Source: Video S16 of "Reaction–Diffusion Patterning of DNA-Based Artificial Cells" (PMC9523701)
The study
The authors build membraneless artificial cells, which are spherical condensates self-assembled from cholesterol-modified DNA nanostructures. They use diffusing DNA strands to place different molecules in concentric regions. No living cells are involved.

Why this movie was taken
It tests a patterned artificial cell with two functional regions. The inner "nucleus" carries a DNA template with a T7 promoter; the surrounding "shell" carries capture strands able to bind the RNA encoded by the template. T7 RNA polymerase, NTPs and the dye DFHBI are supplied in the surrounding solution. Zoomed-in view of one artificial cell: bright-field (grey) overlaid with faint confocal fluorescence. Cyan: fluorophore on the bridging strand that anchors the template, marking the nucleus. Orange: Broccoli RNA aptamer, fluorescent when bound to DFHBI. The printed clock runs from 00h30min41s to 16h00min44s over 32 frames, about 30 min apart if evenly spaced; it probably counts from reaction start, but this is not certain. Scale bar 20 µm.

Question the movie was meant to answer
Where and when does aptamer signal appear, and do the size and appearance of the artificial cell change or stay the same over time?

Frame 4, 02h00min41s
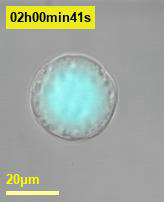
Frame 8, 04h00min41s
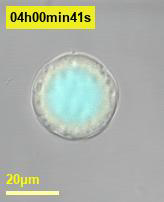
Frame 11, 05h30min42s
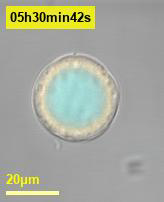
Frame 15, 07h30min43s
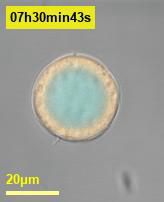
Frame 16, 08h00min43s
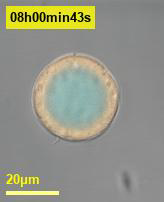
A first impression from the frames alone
Broccoli RNA loads the shell from the inside out, like a capture front. The frames show a faint aptamer ring just outside the nucleus at about 2 h. It strengthens while a dim outer zone remains to about 5h30, and it reaches the rim by about 7h30-8h30. Uniform brightening of a fixed pattern would not move the outer edge. Inference: transcripts leaving the template region bind the first free capture strands, and later ones travel past occupied sites, so the artificial cell's loading has a reaction-diffusion front of its own. Caveat: some of the outward step falls between frames 11 and 12, where the rim optics also change.

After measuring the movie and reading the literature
RNA fills the artificial cell's shell outward
In 4 of 4 measured DNA artificial cells, RNA signal fills the storage shell from its inner edge to the rim over about 5 to 8 hours, a real effect that the source paper already describes, plots and controls for.

The first reader saw RNA signal start beside the nucleus and spread to the rim, and proposed that transcripts fill the nearest capture strands before travelling farther. The observation is right. The mechanism is likely but not directly tested. Both the observation and the basic mechanism are in the source paper.

The bright-field overlay is a poor place to measure this, because the cyan dye bleaches and shifts the colours. Video S15 shows the same artificial cell in fluorescence. Its aptamer ring is faint at 1.5-2 h, peaks at 12.25 µm from the centre until 4.5 h, and then moves outward; the outer half-maximum goes from 13.4 µm at 2 h to 15.8 µm at 8.5 h. Three more artificial cells behave alike, making 4 of 4. The inner shell rises before the outer shell in 32 of 32 sectors.

Focus does not explain it. Some early change of focus or settling is present, since the cyan radius grows over the first frames, and this makes the onset uncertain. But from frame 4 the cyan nucleus does not grow in any of the four, while the aptamer edge moves 1.3-2.6 µm outward.

Is the cause filling of sites? At 6 h in the main artificial cell the inner shell holds 97% of its final signal and the outer shell 38%. A model with limited sites fits better than two without (rms 0.038 against 0.063 and 0.076), though on one artificial cell and with the late acceleration missed. Against a simple fixed store, load in the two S13 artificial cells keeps rising after the edge reaches the rim, and load later falls to 79-91% of maximum in all four. Capture density was not varied, so filling remains an inference.

The paper reports the event directly. Figure 4c says the signal starts at the nucleus-shell interface and propagates outward; Figure 4d plots it with an arrow. The text calls the front clearly observable. Figure S16 gives six more maps, and Figure S17 the reverse control, where RNA made in solution fills from the outside in. Figures S15, S18 and S19 support a nuclear source.

What is added here is a speed, fill fractions, a focus check and a small model comparison, all from compressed, display-scaled movies. The finding is real, ordinary for this system and already published, so it scores low.

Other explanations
1. Uniform brightening of a fixed pattern: excluded in 4 of 4 by half-rise times. Under 1%.
2. Focal change: real early, but from frame 4 it predicts no outward shift in 4 of 4, against 1.3-2.6 µm seen. About 1% as main cause.
3. Cyan leakage or bleaching revealing orange: distorts S16; in S15 red starts near zero where cyan is strongest. About 1%.
4. Outward diffusion with weak or no site saturation: fits less well in one artificial cell but was not refuted experimentally. About 12% as the reason for edge movement.
5. RNA made in solution: would fill inward (Figure S17); no supernatant signal in Figure S19. Under 1%.

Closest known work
PMC9523701 (source paper, opened): nearest; same event, same direction, radial maps and reverse control. Left over: only front speed, fill fractions, focus check and a one-cell model comparison.
PMC11583213 (opened, passages): RNA substrate enters DNA condensates and binds anchor strands as an inward front; external supply.
PMC12373509 (opened, passages): DNA invaders in DNA condensates, sharp linear front from outside, with swelling; here no swelling is seen and the front is broad.
PMC12423304 (opened, passages): transcription inside a DNA protonucleus, proceeding edge to centre; no capture shell.
PMC11567899 (search listing only, not opened): co-transcriptional RNA condensates.

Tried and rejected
Red-minus-blue in S16 rejected as main measure (cyan bleaching). My earlier statements that loading ends at rim arrival, and that cyan radius was constant within 0.03 µm, were too strong: the first fails in S13, the second depends on the method; both are withdrawn. A first model fit was poor and undecided (saturable 0.083, linear 0.096-0.101) and was replaced by one with bounded geometry. No law of motion can be chosen. Touching pair and edge-cut object in S13 not measured. Four literature searches gave nothing closer than the source paper.

